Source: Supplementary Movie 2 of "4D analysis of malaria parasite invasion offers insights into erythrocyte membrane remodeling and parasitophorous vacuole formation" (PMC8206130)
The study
The authors film live Plasmodium falciparum (3D7) merozoites, the blood-stage form that enters red cells, with human erythrocytes in fast 3D, and measure what the parasite and the host membrane do.

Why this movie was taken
It accompanies the tracking of single merozoites over time. No inhibitor is mentioned for it. For these experiments the methods give PKH26 as the erythrocyte membrane dye and a MitoTracker dye in the parasite; MitoTracker labels the merozoite asymmetrically, so it can be used to follow orientation. Colours are not keyed: the opening view appears to show membrane in magenta and parasite in cyan, with an enlarged crop at right; the closing view appears to show membrane in a purple-to-orange intensity scale and parasite in cyan, as three orthogonal slices. The file seems to join clips, possibly with separate clocks: 00:00:01 in the first frame, 0:03:59.700 in the last. Frame interval is not stated. The last view has a 1 µm bar; the first bar is unlabelled.

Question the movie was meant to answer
How do the merozoite's position and orientation, and the membrane near it, change over time?

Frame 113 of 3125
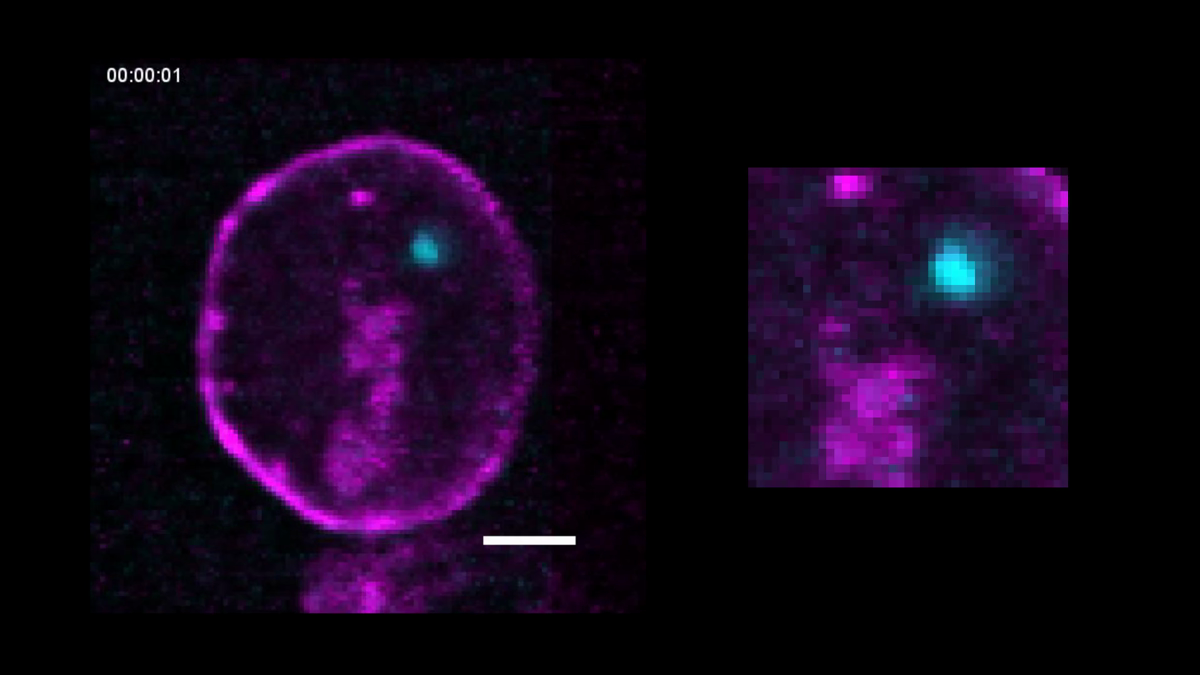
The system is an encounter between a *Plasmodium falciparum* merozoite, about a micrometre long, and a far larger human erythrocyte. The red cell has no nucleus or endocytic machinery, only a lipid bilayer over a spectrin skeleton, so the parasite must drive its own entry. From other work, the merozoite attaches, deforms the host surface and turns its apical end toward it. Rhoptries and micronemes then release the proteins that form a tight junction, and actomyosin drives the parasite in as host membrane becomes the parasitophorous vacuole. Because MitoTracker labels the merozoite off-centre, tracking it against PKH26 can test when the parasite reorients and how the membrane responds.

At 1 s on the clock, the erythrocyte is intact, its PKH26-labelled membrane continuous around a smooth rim. Patchy membrane signal within the outline is probably the dimpled surface grazing the imaging plane. The merozoite lies within this outline, away from the rim, as a compact MitoTracker spot with a fainter halo skewed toward the nearest edge, hinting at polarity without identifying its apex. No PKH26 ring surrounds it. This view cannot tell whether it sits on the broad face of the cell or already inside, so I would not yet call it invaded.

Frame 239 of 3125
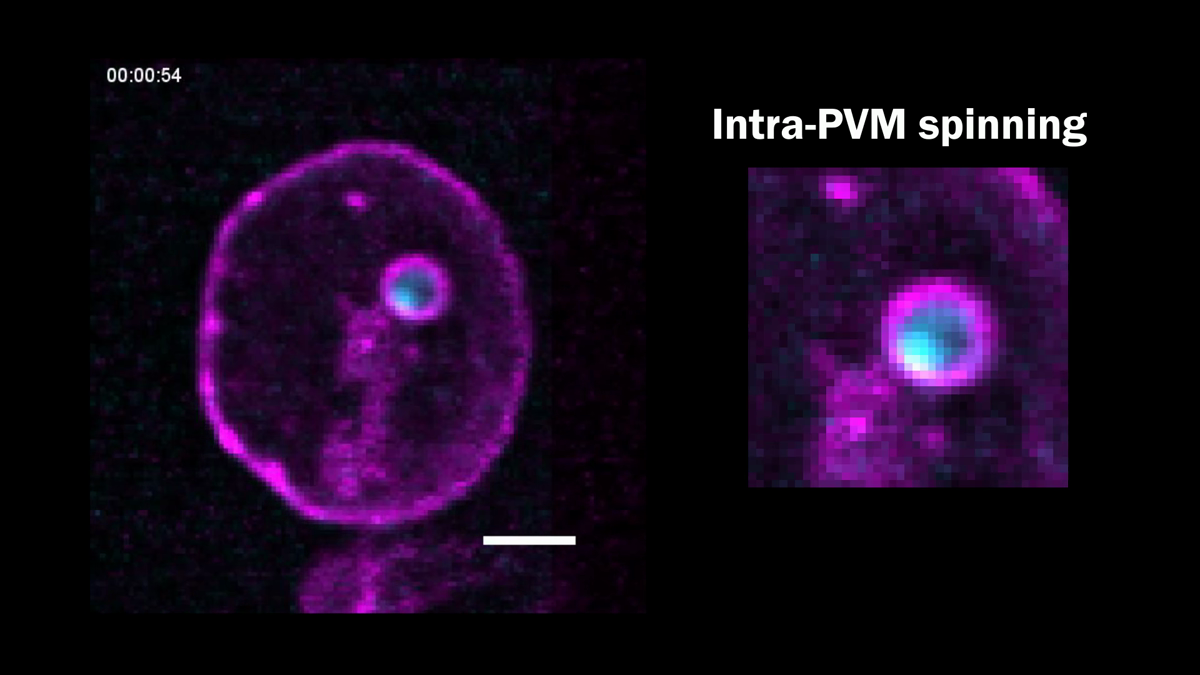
The merozoite has moved from surface exploration to entry, and now sits inside a vacuole bounded by host-derived membrane. It was still outside at first, which settles my earlier doubt: by 5 s it has left the erythrocyte's outline, at 11 s a merozoite, probably the same one, overlaps the rim, and from 14 s it is back on the broad face, settling beside the dimple by 23 s. It therefore travels micrometres before committing.

At 28 to 29 s it elongates, and PKH26 gathers around its faint end, opposite the MitoTracker-rich end. That fits apical-first entry with the mitochondrion trailing. PKH26 nearly surrounds it by 33 s and forms a ring by about 36 s, consistent with rapid wrapping by erythrocyte lipid as actomyosin pulls it through the junction.

The MitoTracker-rich end then stays on its trailing side until about 43 s, as if still held there, and only afterwards swings to nearly the opposite flank by 54 s. That order supports the labelled spinning as something that follows entry. Residual motor activity probably drives it; in *Toxoplasma*, twisting is required for efficient closure of the invasion pore (PMC7644091), but sealing is not resolved here. The erythrocyte rim stays smooth.

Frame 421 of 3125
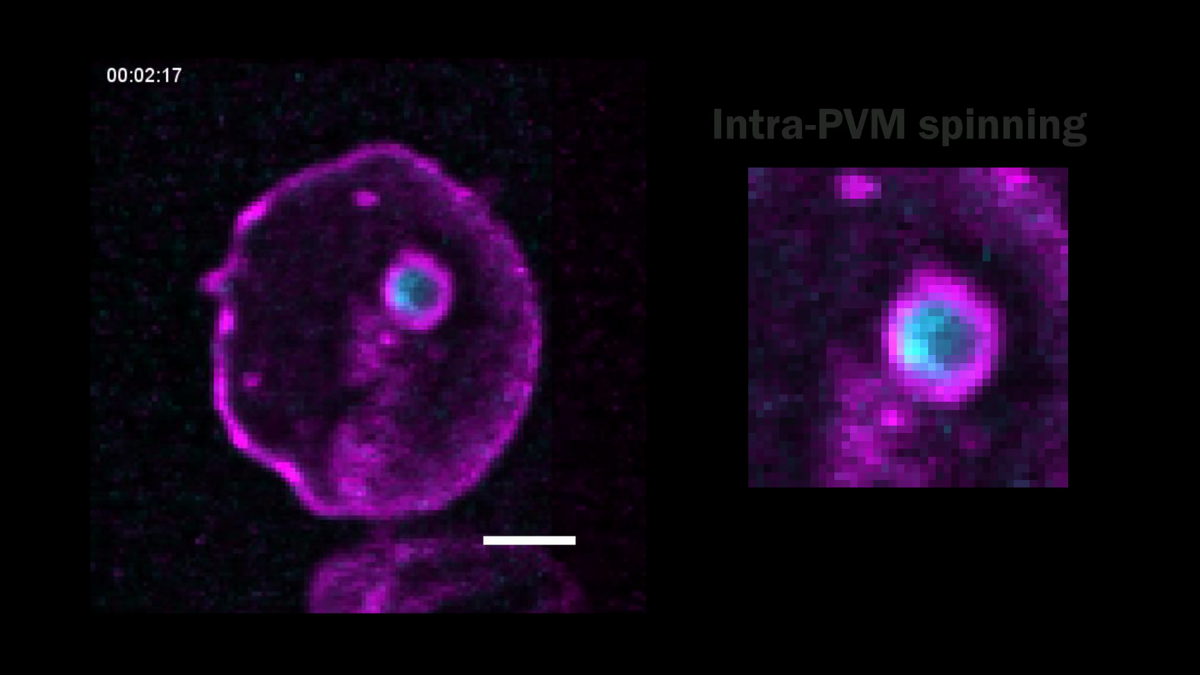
The merozoite keeps turning inside its vacuole for more than a minute, while the host cell begins to lose its smooth contour. The turning is fast: the MitoTracker-rich side lies at one pole at 57 s, the opposite pole at 1:00 and a flank at 1:02, so it can reverse within about 3 s. Large swings like these continue to 2:17 without slowing. MitoTracker becomes diffuse at 1:49 and 2:03, then returns to a flank at 2:17, so the dimming is better explained by tilt out of the plane than by bleaching. The PKH26-labelled vacuole alternates between round and oval, probably because it fits tightly around an ovoid parasite that tumbles as well as spins. It stays near the dimple, so the motion is mainly rotation, probably driven by residual actomyosin activity.

From about 1:15 to 1:20 the erythrocyte's rim roughens, and it is clearly angular by 1:40. A small projection stands out on the rim far from the parasite by about 1:52 and persists at 2:17. This fits early echinocytosis about 40 s after enclosure; in other work it begins 30 to 70 s after internalization and accompanies rapid rotation of the parasite (PMC3515438). Calcium entry or parasite secretion may contribute, and light stress remains possible. Vacuole sealing is still unresolved.

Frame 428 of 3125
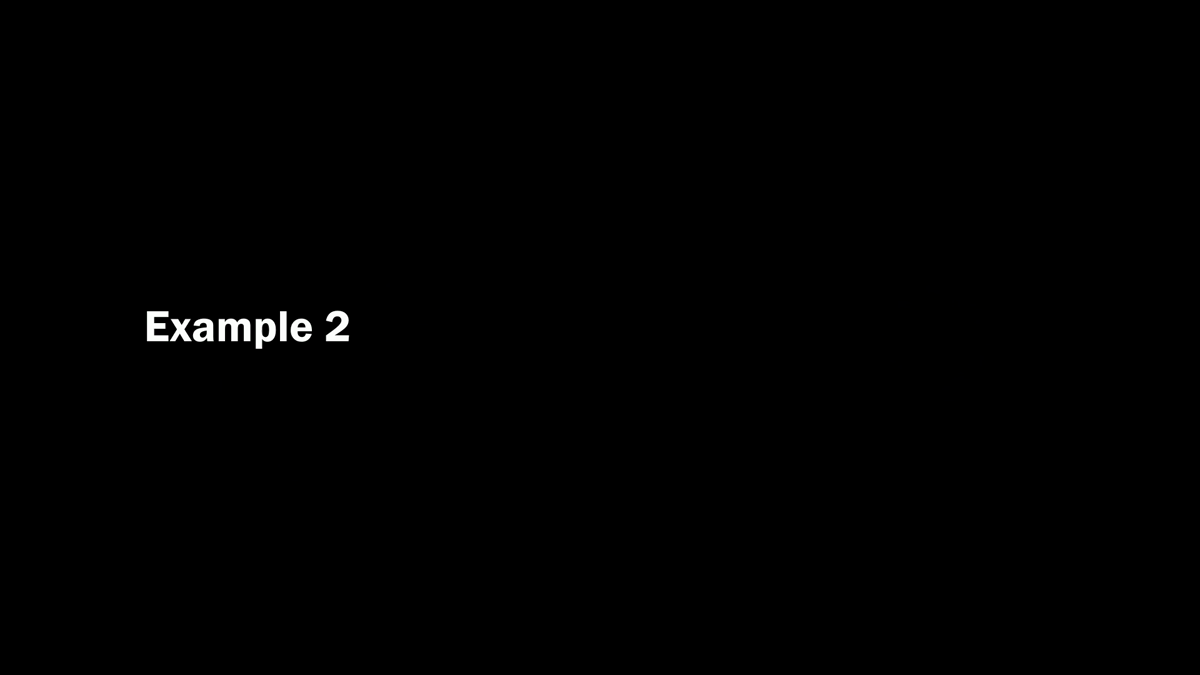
The first merozoite's record ends here, and a title card introduces a second example, so this interval shows no new biology and the missing cell is an edit, not lysis or parasite loss. When last seen at 2:17, the parasite was still enclosed by a PKH26-labelled vacuole in an intact erythrocyte, with its MitoTracker-rich side against one flank. Whether it later stopped turning, whether the vacuole sealed and whether the host's early shape change became full echinocytosis all stay open.

A second invasion can test which steps are general: surface travel before commitment, MitoTracker-rich end trailing, PKH26 wrapping within seconds, and prolonged rotation afterward. If rotation recurs without the host becoming angular, the two are probably separable; if both recur in that order, the host response looks more like a consequence of invasion, though light stress would still need an uninfected neighbour as a control.

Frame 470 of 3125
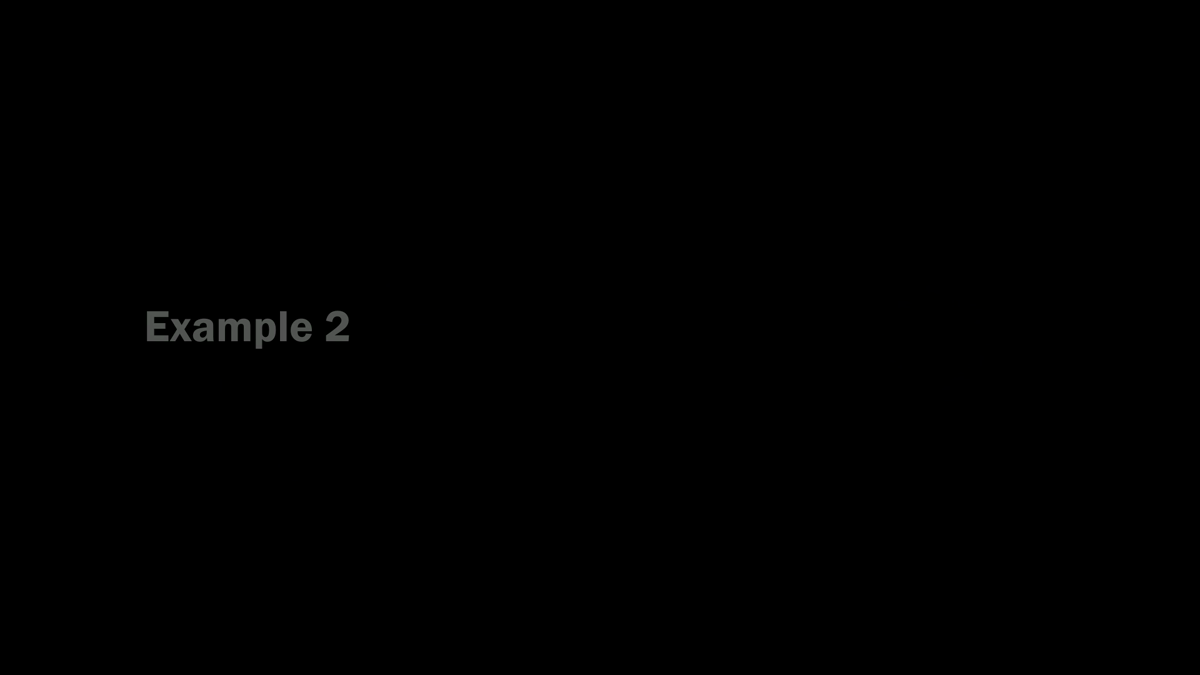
No merozoite or erythrocyte is on view in this interval, only the title card for the second example fading out, so it adds no evidence about invasion and the open questions from the first cell stand. The second encounter should be read as a separate parasite and host, probably with its own clock, rather than as a later stage of the first infection.

When it opens, the first thing to establish is whether PKH26-labelled membrane already surrounds the merozoite. A bare MitoTracker-labelled parasite would mean the record starts before entry and can test whether the MitoTracker-rich end trails again; an existing PKH26 ring would limit it to behaviour inside the vacuole. The host's starting contour matters equally, because an erythrocyte that is angular before entry would weaken the link I drew between invasion and early echinocytosis.

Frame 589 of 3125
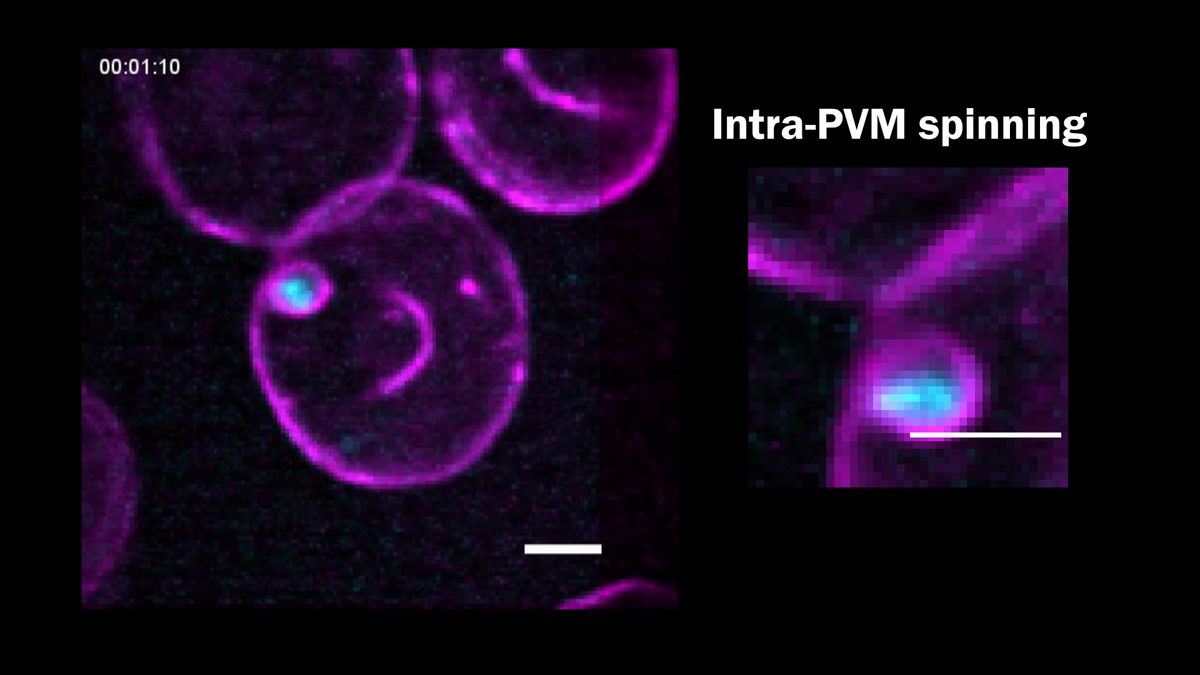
This second merozoite starts outside a PKH26 vacuole and repeats the travel, deformation, wrapping and turning sequence. Between 2 and 9 s it moves several micrometres around the erythrocyte, from its face to the rim, before committing. At 12 s, a PKH26-labelled fold runs from its inner end back toward the erythrocyte rim, suggesting that the parasite is pressing or pulling the host surface inward. By about 15 s that fold has gone, and a PKH26 cup holds the inward-facing side while the MitoTracker-rich side lies toward the rim. This again fits apical-first entry with the mitochondrion trailing, as actomyosin probably draws the parasite through the junction.

The cup deepens at 23 s and becomes a nearly complete ring by about 33 s, so wrapping takes 15 to 20 s. MitoTracker then shifts from the flank nearest the neighbouring red cell toward the opposite flank by 1:10, supporting rotation within the vacuole. The vacuole still abuts the rim, so sealing remains unresolved.

The host stays smooth, but only about 35 s after enclosure, too soon to test my echinocytosis link. Another merozoite drifts past outside at 44 s and 1:00 without visibly invading.

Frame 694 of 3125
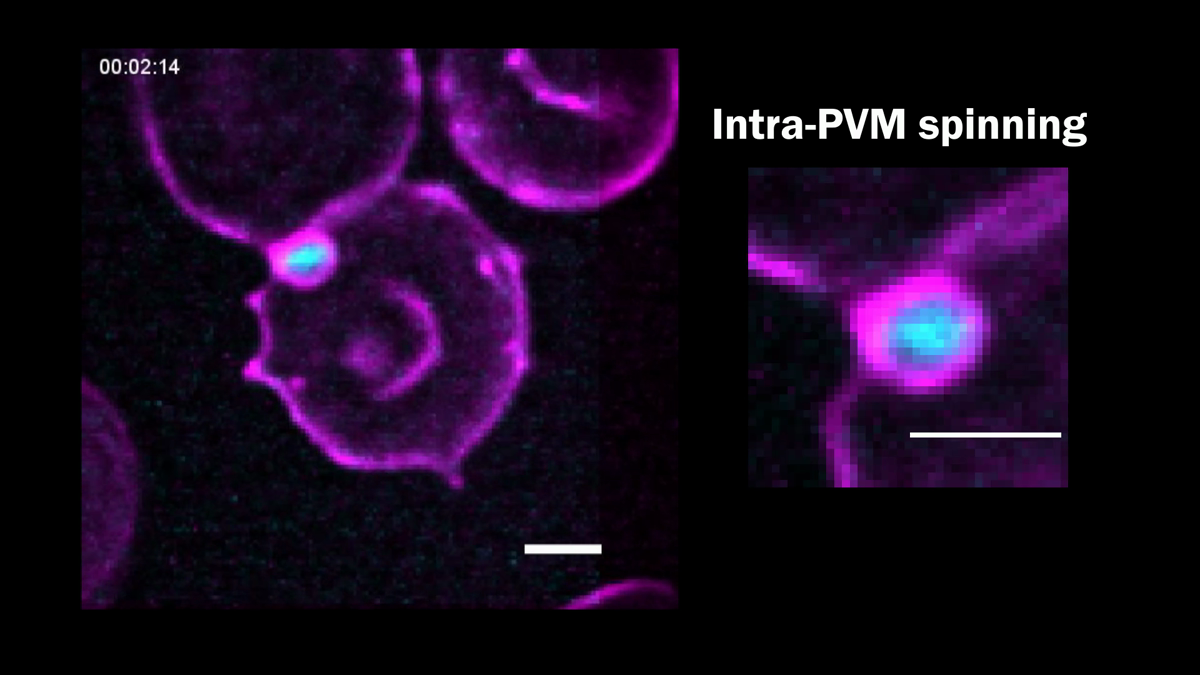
The invaded erythrocyte is now undergoing echinocytosis, and its neighbours supply the control that the first example lacked. Its rim is still nearly smooth at 1:21, turns angular by about 1:27 and forms a first projection on the parasite's side of the cell by about 1:31; another stands on the far side by about 1:35. Several projections stand out by 2:14. The dimple changes with the rim: a PKH26 ring, absent at 1:21, appears within it by about 1:27 and later becomes a patch, so the remodelling reaches the broad face as well as the edge.

Adjacent red cells with no visible parasite stay smooth under the same illumination, which weakens general light stress as the cause. Onset about 50 s after enclosure resembles the first cell's delay. Calcium entry or secreted parasite material could be disturbing the membrane-skeleton balance across the whole cell, but neither is measured here.

The merozoite keeps reorienting: its MitoTracker-rich side lies inward at 1:21 and 1:42 but is more central at 1:53 and 2:14. By about 2:02 PKH26 thickens on the vacuole's rim-facing side, probably because crumpling host membrane, vacuole and neighbour overlap there. Vacuole sealing remains unresolved.

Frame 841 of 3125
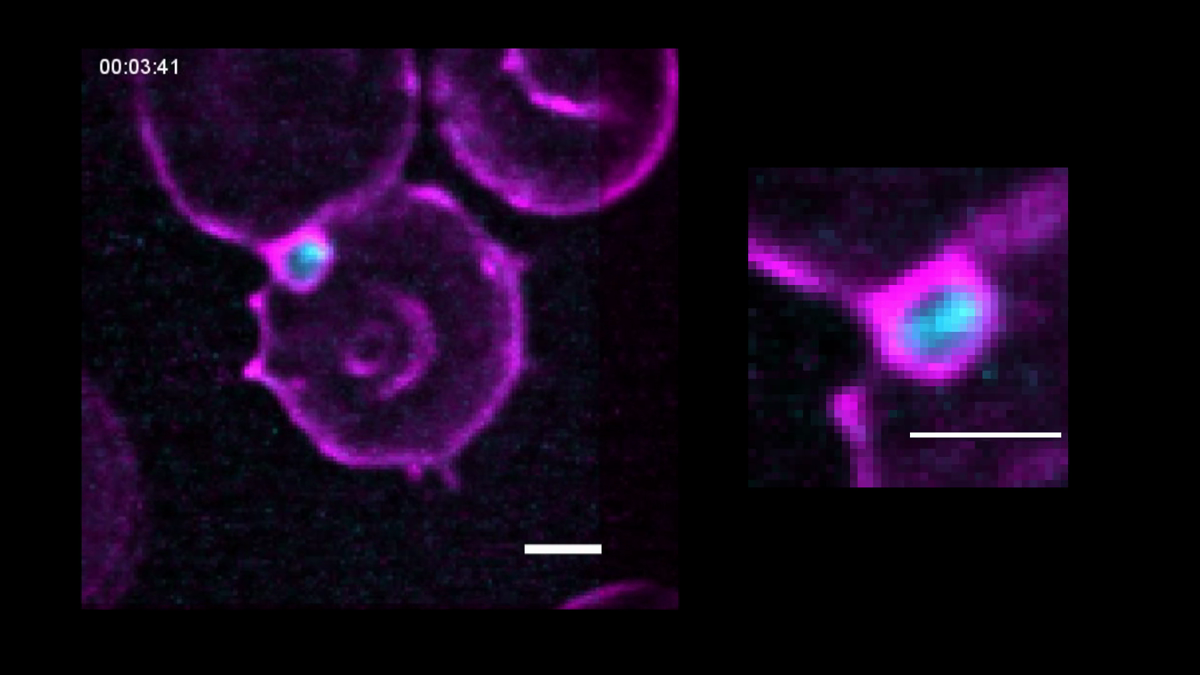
The merozoite's turning narrows to rocking while its host's echinocytosis settles into a nearly stable crumpled state. MitoTracker still makes large shifts at first, lying toward the inner side at 2:18, the rim-facing side at 2:29 and stretching obliquely across the parasite by 2:43. From about 2:46 it stays mostly within the inward half, apart from diffuse phases such as 3:27 that could be out-of-plane tilt, yet it still moves within that half every few seconds. The spinning label fades at about this point, so the parasite has lost range rather than stopped, probably as residual motor activity declines or the vacuole constrains it. In other work, rapid rotation also ceases toward the end of the echinocytosis phase (PMC3515438).

The vacuole stays at the rim, its thick PKH26 side drawn to a point where host and neighbour membranes meet. That could be a remaining attachment or simply tight apposition, so sealing is still open.

The erythrocyte keeps its earlier projections and adds a small one beside the far-side spike by 3:11, while the ring within its dimple shrinks to a smaller, sharper one, probably a persistent membrane fold. Neighbours remain smooth, again favouring an invasion-linked response, and the host has neither lysed nor recovered.

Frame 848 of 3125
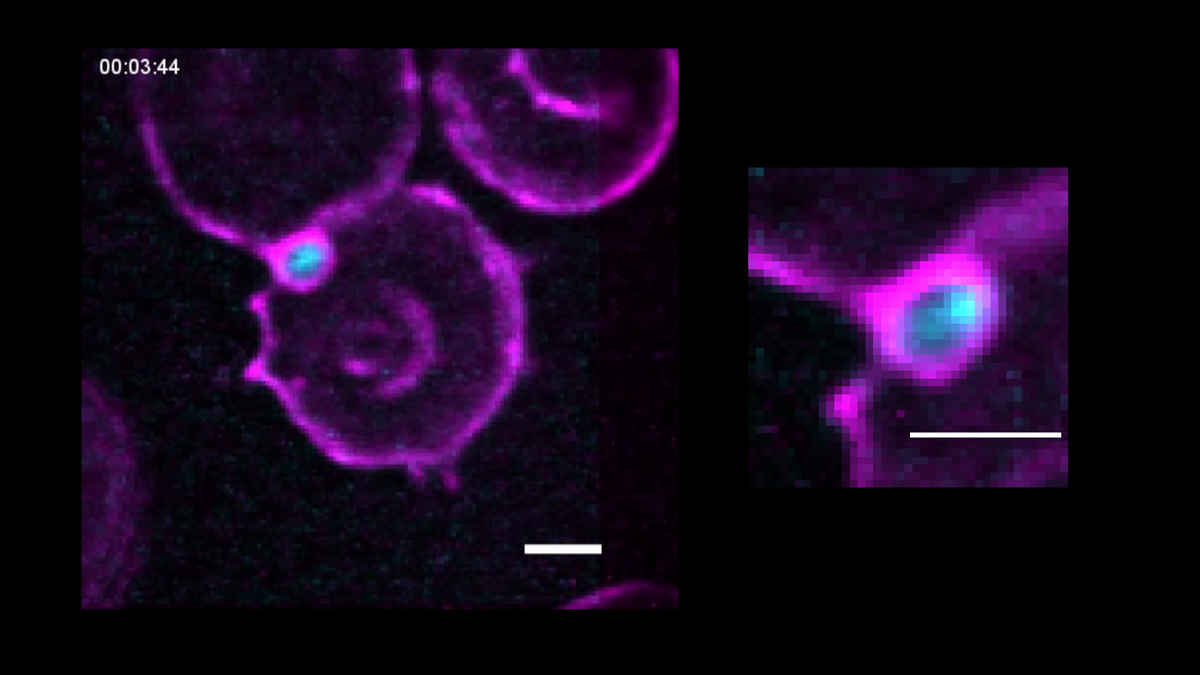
The merozoite shows only a small shift and its host stays crumpled, as expected over about 3 s. MitoTracker, stretched across the parasite at 3:41, is more concentrated by 3:44 at the end pointing inward along the contact with the neighbouring red cell, while the opposite end dims. The mitochondrion stays on the side it has mostly favoured for the past minute, so this looks like slight rocking or tilt into the imaging plane rather than renewed spinning. It fits a parasite whose motor activity is probably fading, or one held by a tight vacuole.

The vacuole keeps its PKH26-thick point against the rim, leaving sealing unresolved. The erythrocyte's main projections persist, so echinocytosis is neither advancing nor reversing visibly. The ring in its dimple is fainter and looks broken, but it has varied in this way for about two minutes, so this moment alone cannot separate a shifting membrane fold from a vesicle moving through focus.

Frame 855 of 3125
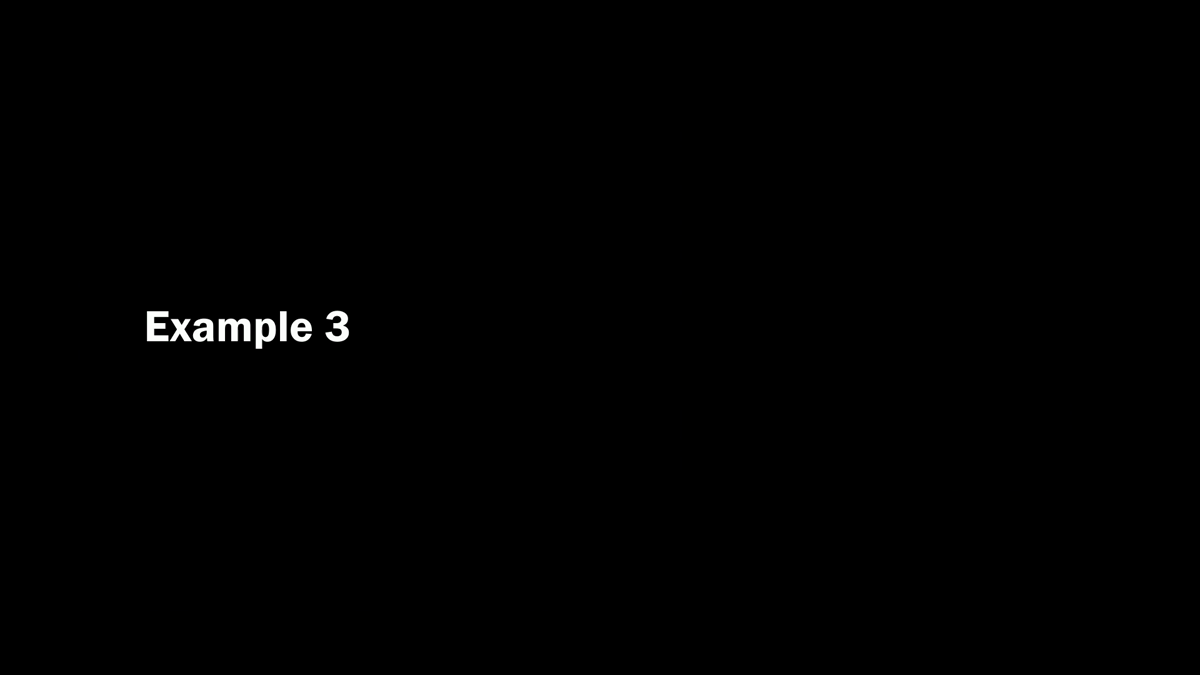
The second parasite's record ends here and a title card introduces a third example, so the cells disappear through an edit and nothing new happens in this interval. When last seen at 3:44, the merozoite was still enclosed in its PKH26-labelled vacuole at the rim of a crumpled but unlysed erythrocyte.

Together, the two infections suggest a rough timetable: wrapping within 10 to 20 s, turning for at least 100 s, and host crumpling that starts about 40 to 55 s after enclosure. The first parasite settled near the dimple and the second at the rim, yet both hosts formed projections away from the parasite. That favours a signal or membrane imbalance spreading through the whole cell, such as calcium entry or an osmotic disturbance after rhoptry secretion, over local mechanical pulling, though none was measured. In other work red cells still become echinocytes when actomyosin disruption blocks entry (PMC7644091), which fits that reading.

A third parasite, probably on its own clock, can test whether that lag holds and whether turning slows as the host crumples. Vacuole sealing remains unresolved.

